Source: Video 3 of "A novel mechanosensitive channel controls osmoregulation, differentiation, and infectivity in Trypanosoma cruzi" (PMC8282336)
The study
T. cruzi is the flagellated protozoan that causes Chagas disease; epimastigotes are the stage that replicates in the gut of the insect vector. The authors target the TcMscS gene with CRISPR-Cas9 and compare the mutants with wild-type Y strain and with control parasites expressing Cas9 and a scrambled guide RNA.

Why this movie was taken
It is part of the basic description of the knockout line. It shows live TcMscS-KO epimastigotes, in which the gene was replaced by a blasticidin resistance cassette; the matching control movie is Video 2 (Cas9 epimastigotes). Single panel, greyscale transmitted light, no fluorescent marker. The optics look like DIC, which the paper states only for its osmotic stress videos; the medium and any surface attachment are not stated for this movie. No scale bar, clock or label is visible in the frames supplied, and the frame interval is not stated. The file has 1929 frames.

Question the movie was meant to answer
How do epimastigotes lacking TcMscS move, compared with the Cas9 control?

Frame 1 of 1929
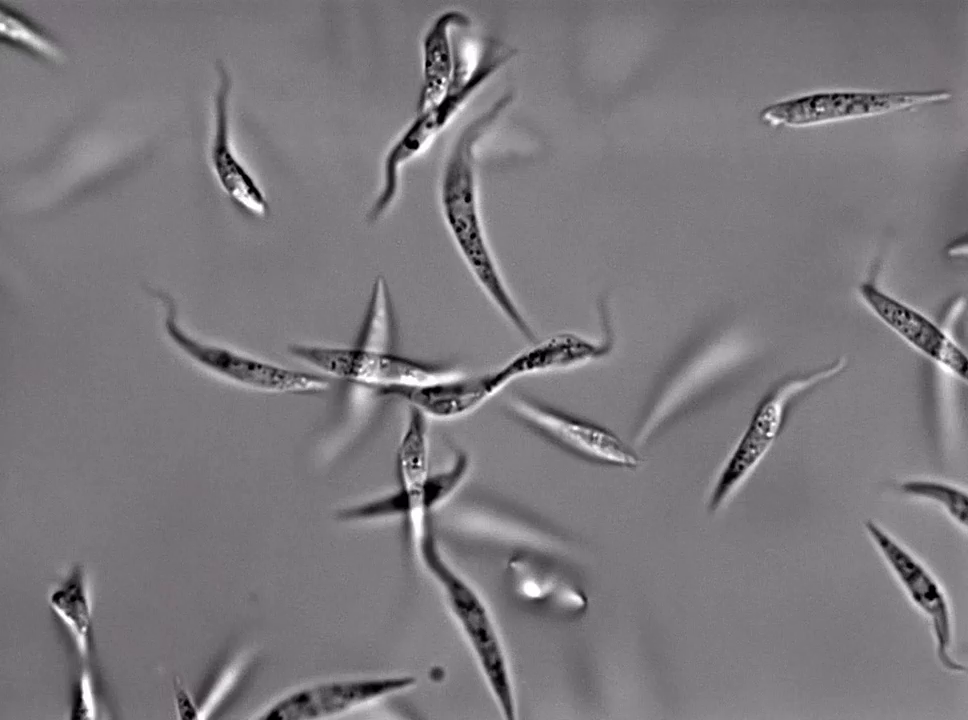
These are *Trypanosoma cruzi* epimastigotes lacking TcMscS, and in this frame they keep the normal body plan of the stage: slender, tapered cells, several with a wavy flagellum running beyond the anterior end. In trypanosomatids generally, a corset of microtubules under the membrane holds this spindle shape while letting it bend. The flagellum leaves a pocket near the kinetoplast, runs attached along part of the body, and then extends free. Dynein slides its axonemal microtubules, and waves usually travel from tip to base, pulling the cell flagellum-first; base-to-tip beats help it reorient.

Bacterial MscS channels open under membrane tension and release solutes. If TcMscS works similarly, its loss could disturb volume or ion balance, and perhaps Ca2+ signals or energy supply, so any effect on swimming may be indirect. The movie tests whether the beat still produces travel.

Most cells here look neither swollen nor rounded, so the knockout has not grossly collapsed cell shape. Their cytoplasm is granular, probably with reservosomes, acidocalcisomes and lipid droplets. Blurred neighbours lie at other depths, so the cells are not all in one layer. Several touch or overlap near the centre, which could be adhesion, division or chance crossing. Curved flagella suggest beating, but one frame cannot show motility.

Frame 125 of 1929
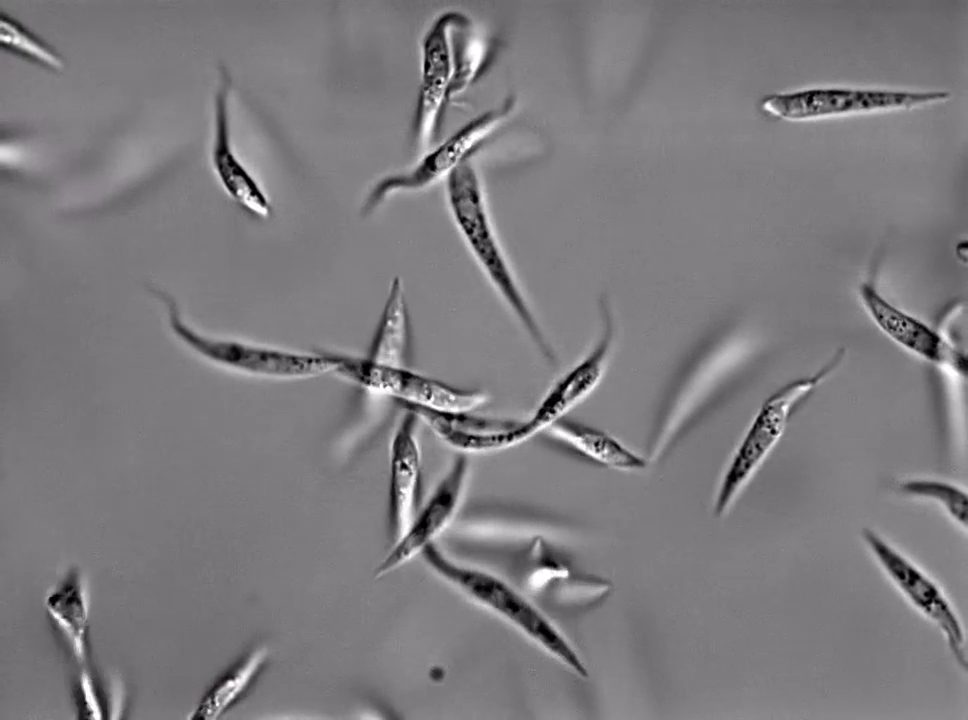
The knockout cells are motile, but over this interval most spend the movement bending and turning in place rather than travelling. One epimastigote in the upper group swings its body down across its neighbour and then back up, while its thin, apparently flagellar end stays nearly fixed. Below the central group, a long cell turns late in the interval about its narrow end. Such pivoting would fit a flagellum stuck to the surface or a neighbour, as epimastigotes attach by the flagellum to the vector's hindgut, but base-to-tip reorienting beats are also possible.

A free flagellum in a cell to the side changes its curve, so axonemal bending persists without TcMscS. Cells turn in different directions while others barely shift, which argues for active movement rather than flow. One cell at the field edge also leaves view.

The upper crossing pair separates, favouring chance overlap there; the central group stays in contact. Slower swimming cannot be judged without the Cas9 control and a time scale.

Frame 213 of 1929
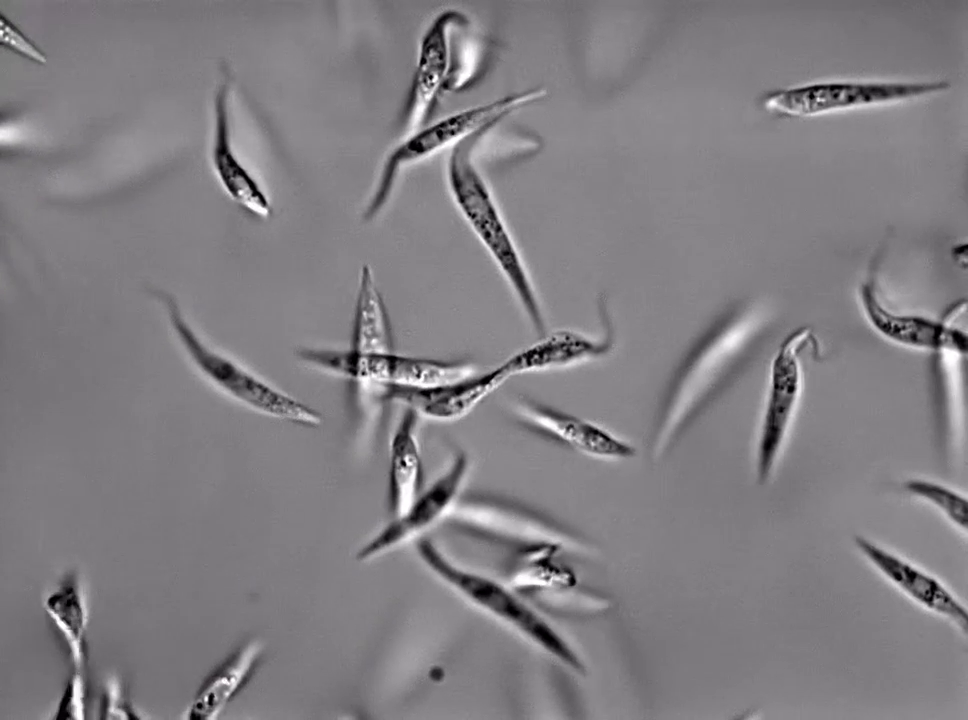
The knockout epimastigotes keep bending and swinging about their flagellar ends, with little net travel. The long cell left of the central group straightens and sweeps its tapered rear away from its neighbours while its flagellar tip barely moves. The upper cell again rocks about its narrow end. A second cell repeating this pattern makes tethering by the flagellum more likely, though the frames show no attachment. The sweep also corrects my earlier note that the central group stays in contact: that cell was probably only overlapping.

Right of the group, one cell holds its flagellum extended for about half the interval, then folds it into a tight hook as its body turns and its rear shifts forward. Dynein activity probably produces that sharp bend, which would reorient the cell. Another long cell changes early from a single arc to an S. It looks like two swellings joined by a waist, possibly late division or two overlapping cells.

Several others barely move, so activity varies among knockout cells.

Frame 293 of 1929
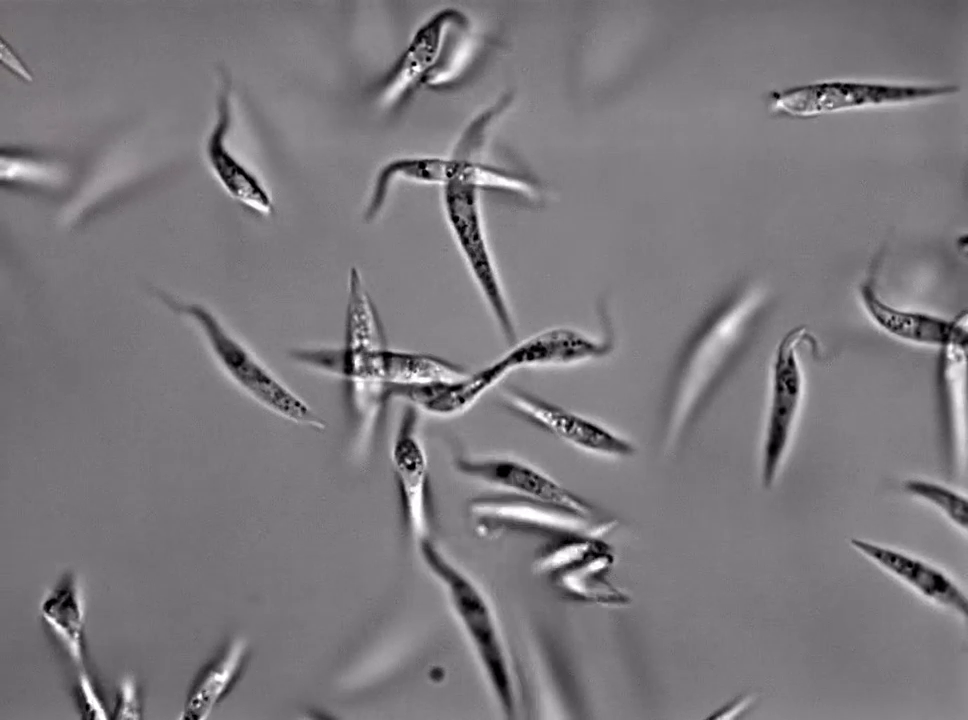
The knockout epimastigotes still generate enough force to turn through large angles, but they remain pivoted at one end. Below the central group, one cell starts slowly, then speeds up and swings its body through more than a right angle, mostly in the second half of the interval, while its narrow, probably flagellar, tip stays put. A freely tumbling cell should shift its pivot, so this strengthens the case for tethering. The long cell just below swings its rear the opposite way about its own narrow end, which argues against flow.

The upper cell rotates down across its neighbour while its bent anterior-looking end holds position. The cell left of the group sweeps its rear aside and back, probably rocking against an elastic flagellar anchor.

The hooked flagellum on the right stays folded, so my earlier emphasis on an active dynein bend needs softening: contact may be holding it. The waisted cell also keeps its shape without separating. Without Video 2, neither tethering nor limited travel can be attributed to TcMscS loss.

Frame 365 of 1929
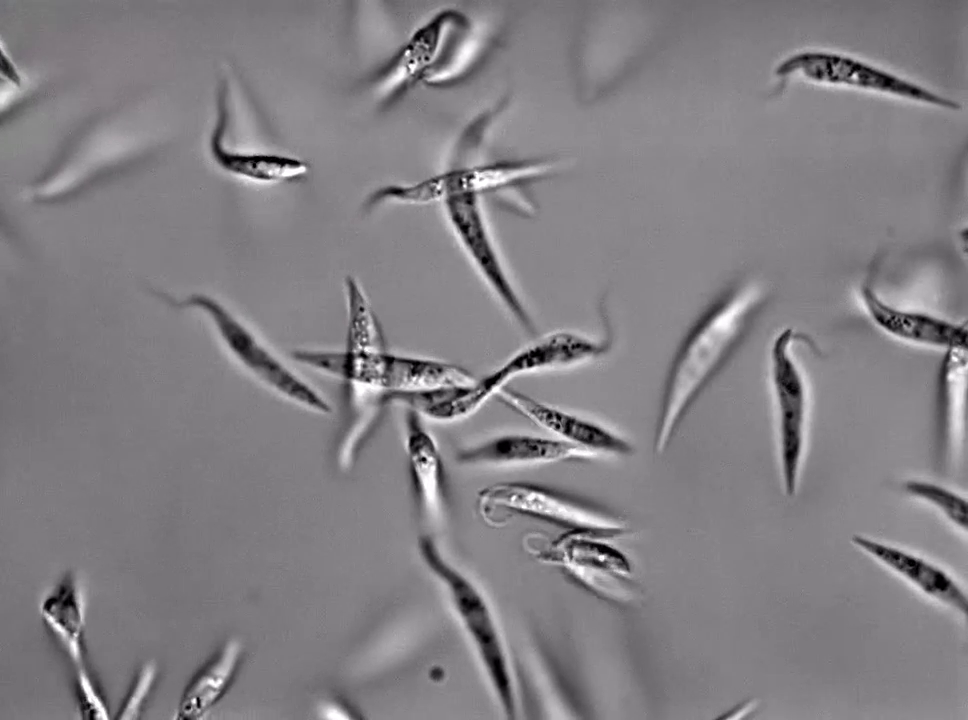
The knockout epimastigotes keep doing mechanical work against what look like anterior anchors, in bursts rather than at a steady rate. The cell below the central group swings its rear toward its neighbour early in the interval, then stops, while its thin end barely moves. The upper crossing cell dips, reverses and then swings up past its starting angle, again around its bent anterior end. A small cell farther left turns more gradually, bending sharply near the base of an almost stationary flagellum. Different timing and directions in nearby cells favour independent axonemal activity over flow; passive recoil could contribute to the reversals.

Below the group, two cells now show free flagella curled into loops. Focus hid these earlier, so I cannot say when the loops formed. Near the field's side, the hooked cell swings its rear late while its fold persists, supporting the contact explanation.

The waisted cell makes no visible progress toward separation, so late division remains unproven.

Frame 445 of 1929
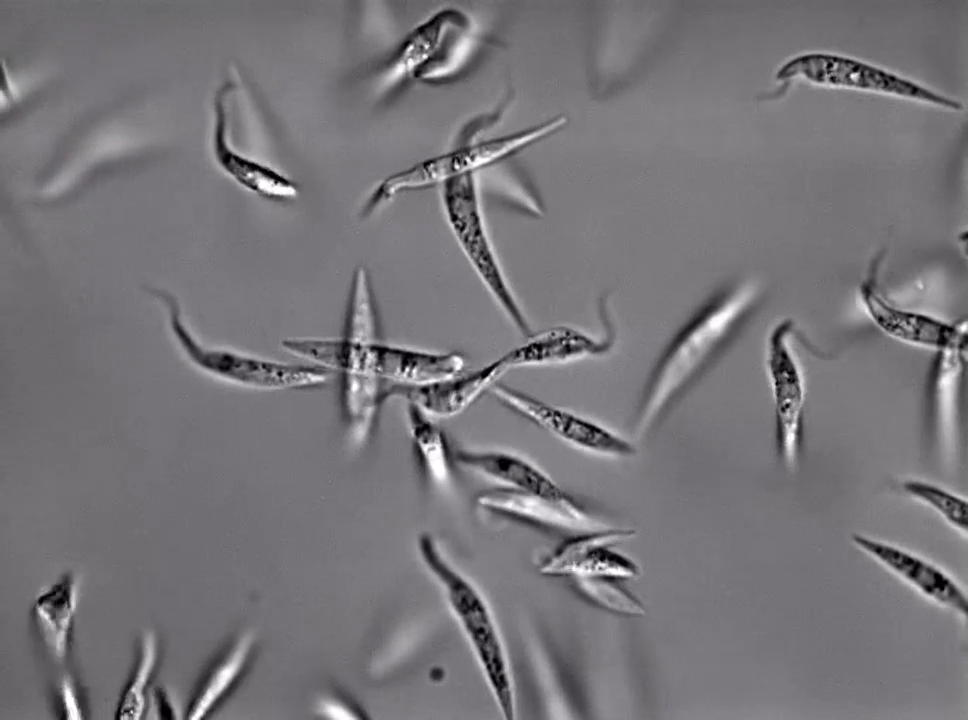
The knockout epimastigotes continue to swing around nearly fixed flagellar ends, and the motion now looks clearly three-dimensional. The cell left of the central group whips its rear up to its neighbour early in the interval, bending near the base of the flagellum, then sinks partway back more slowly. A fast stroke and slow return would fit an active axonemal bend followed by elastic recoil or drag, though a weaker active beat is possible.

Near the field's side, the hooked cell swings its rear outward and back, then tips it out of focus late on. Its tight flagellar fold opens into a shallow wave, so the hook is reversible and my earlier idea of contact holding it weakens. The curled flagella below the group fade from view, and focus alone could explain that.

In the group, the horizontal cell's blunt end pulls clear of the waisted cell, again favouring overlap over adhesion. The waisted cell still does not separate.

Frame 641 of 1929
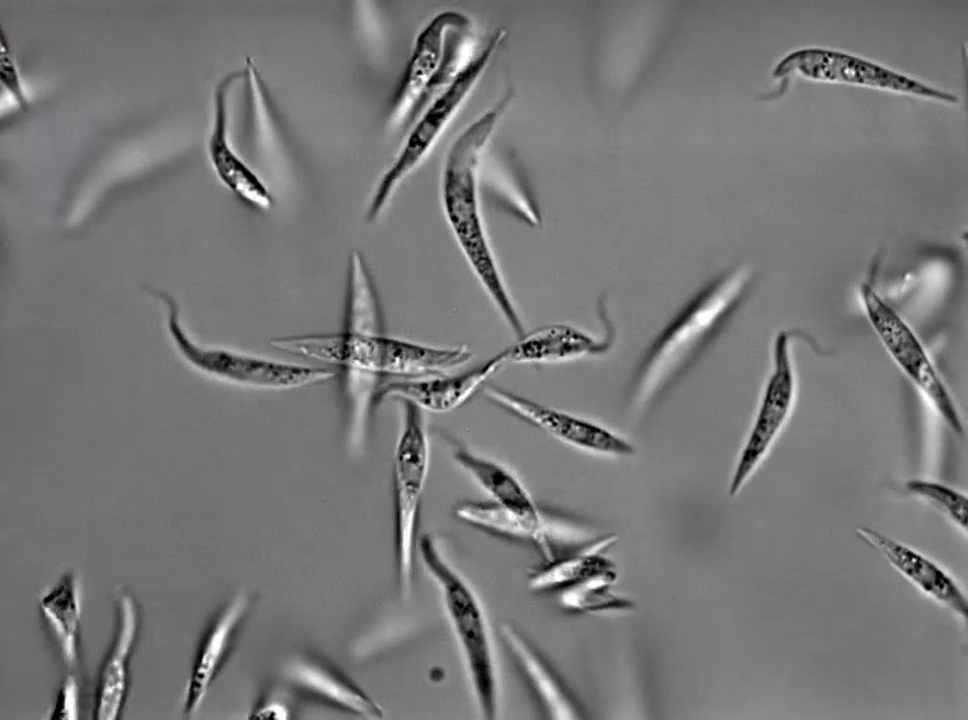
The knockout epimastigotes are rocking repeatedly around their anterior ends, so the force generation is sustained but still gives almost no travel. The cell just below the central group, at first tipped steeply out of focus, swings down until its whole body is sharp by mid-interval, then begins to tip away again. Its apparent lengthening is therefore rotation in depth, not growth. The cell left of the group drops its rear, returns, drops and returns again while its flagellar tip barely moves. Repeated strokes favour recurrent axonemal beating over a single passive recoil, although an elastic anchor may help the returns. The upper crossing cell instead turns progressively clear of its neighbour about its narrow end.

The waisted cell still does not separate. A thin process persists at the end opposite its clear flagellum. If that is a second flagellum, daughters joined at their posterior ends would fit late cytokinesis, but it may belong to the pivoting cell beneath.

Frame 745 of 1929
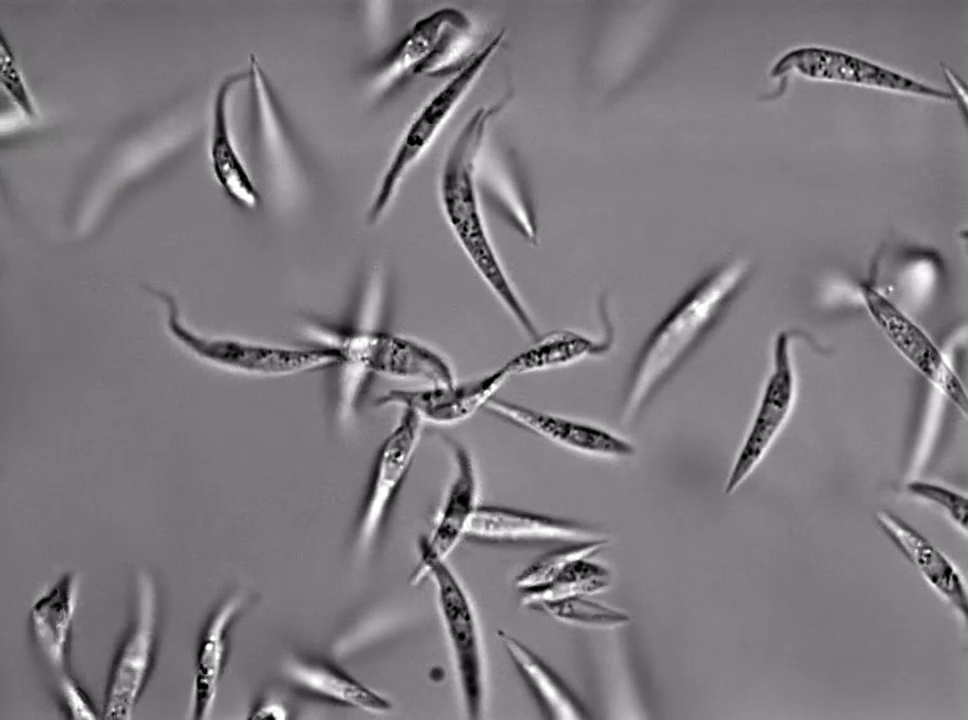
The knockout epimastigotes keep rocking around anchored anterior ends, and their strokes differ in timing. The cell left of the central group swings its rear down and back up twice, while its flagellar tip barely moves. This reversibility again points to recurrent axonemal beating, perhaps with elastic return from the anchor. Below the group, another cell lifts its rear toward horizontal, then sweeps past vertical across a neighbour late in the interval, pivoting near its flagellar end. Such large turns show that force generation persists without TcMscS, but tethering would hide its swimming speed.

The horizontal cell in the group stays extended until late, then tilts in depth and shows a curved, tapering process reaching the waisted cell. My earlier "blunt end" was therefore probably its flagellar end, folded or foreshortened. Flagellar contact between cells is possible, but so is overlap.

The waisted cell remains unseparated. Its thin end process keeps its place while the cell beneath rotates, slightly favouring a second flagellum.

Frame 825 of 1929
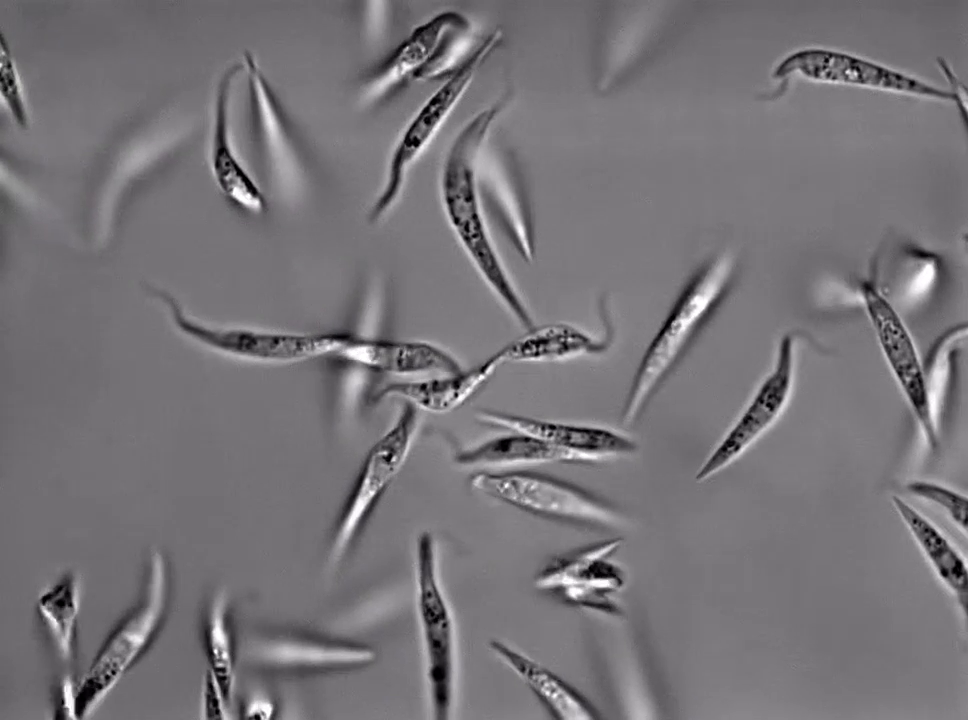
The knockout epimastigotes still store or generate enough force for large reversals about a flagellar anchor. Below the central group, the cell that had swept past vertical now swings back the other way, slowly at first and then rapidly late in the interval, ending almost horizontal after more than a right angle. Its flagellar end stays in the same small region while its rear travels a long arc. Slow bending followed by a quick swing would fit a renewed axonemal beat, but elastic release of a strained attachment is also possible; repeated frames make the exact speed uncertain.

The blurred neighbour's blunt end rises during the same fast swing, so the sweeping body may have pushed it or dragged it through the fluid. Independent beating is possible too.

Toward the side, the formerly hooked cell gradually swings its rear inward, toward the central group, while its flagellar base stays put. The cell left of the group is comparatively quiet, suggesting intermittent activity. The waisted cell keeps its terminal process without separating.

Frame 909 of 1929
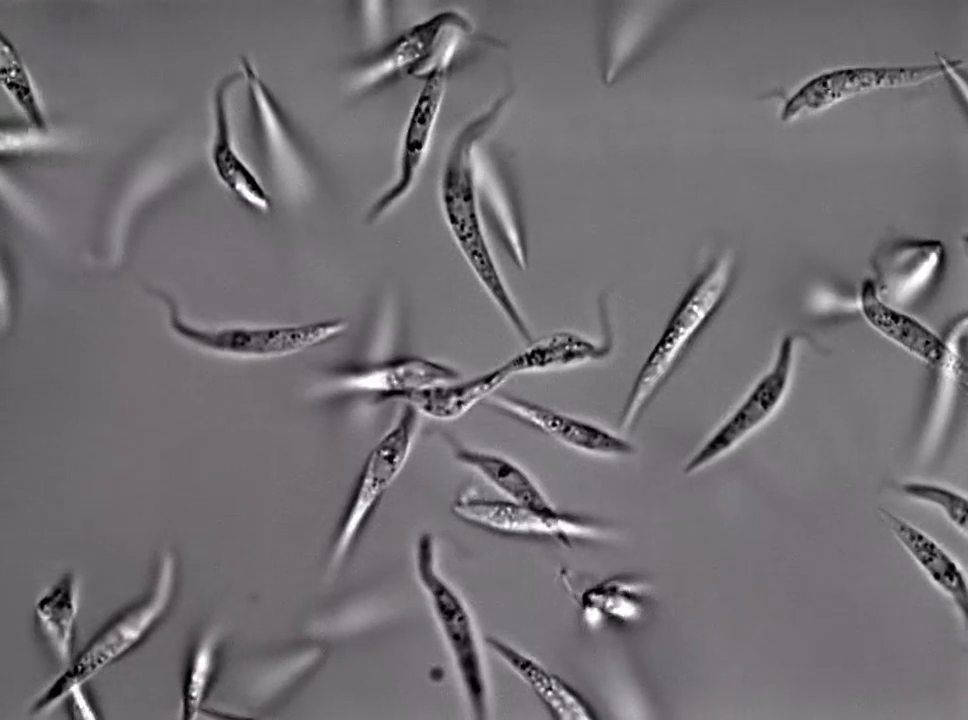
The knockout epimastigotes keep rocking about held flagellar ends, each on its own schedule. In the central group, the horizontal cell tips its rear steeply out of focus early, so its body looks shortened, then slowly lays it back down. Its curved end stays against the waisted cell throughout, which supports that end being its anchor, on either that cell or the surface. Its rear comes clear of the left-hand cell, so those two only overlapped.

Below the group, the cell that had just swung up to near-horizontal is quiet at first, then drops its rear across the blunt neighbour late on while its flagellar tip barely moves. Such a pause fits intermittent axonemal beating, though drag or elastic recoil could help. The upper crossing cell rocks twice about its narrow end, and near the field's side another cell swings its rear outward late as its front bends. The waisted cell remains unseparated, its terminal process now partly hidden. Travel stays minimal, so the movie still shows working flagella rather than swimming speed.

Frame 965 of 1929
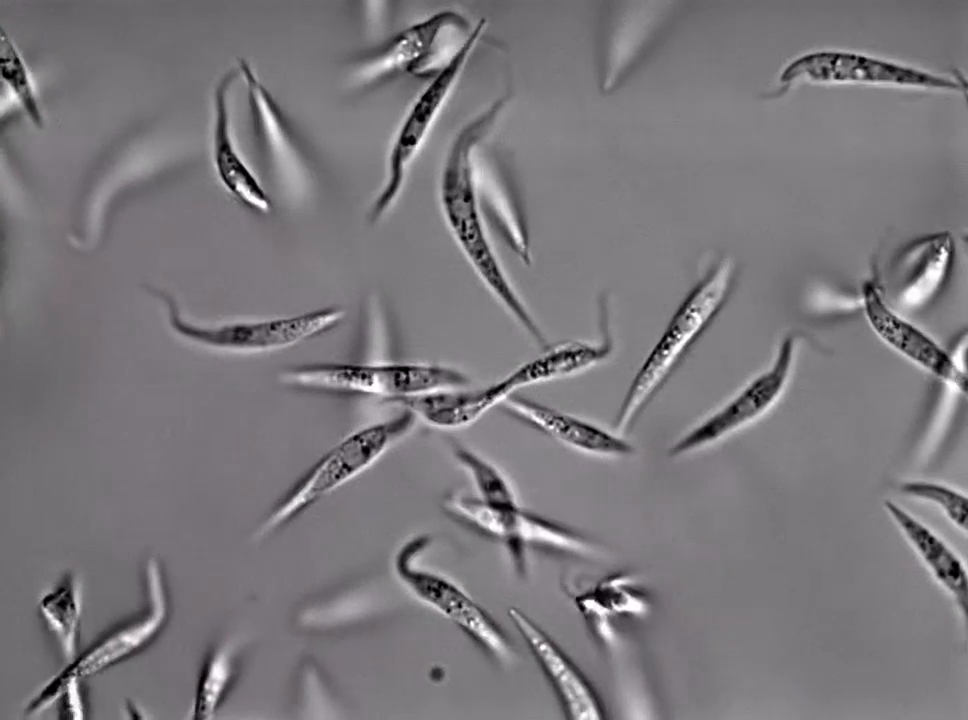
The knockout epimastigotes are bending sharply near their anterior ends, so the rest of each body turns like a fairly stiff lever. Below the group, one long cell folds its narrow front into a hook early in the interval, carrying its rear up to a neighbour. The body then changes little while the hook tightens and holds. A sustained axonemal bend would explain this, with the microtubule corset probably keeping the body straighter, but contact with the surface could also hold it. No wave is seen travelling along the flagellum, so my earlier "recurrent axonemal beating" should be read as repeated bending.

The cell under the waisted one swings its rear outward steadily, while the crossing cell nearby lifts, then drops its rear quickly late on; both keep their flagellar ends in place. In a small, steeply tipped cluster to the right, a flagellum changes from straight to curved as its base shifts and its tip stays almost still. That tip too is probably held, so this is another case of flexing between an anchor and a body. The waisted cell remains unseparated.

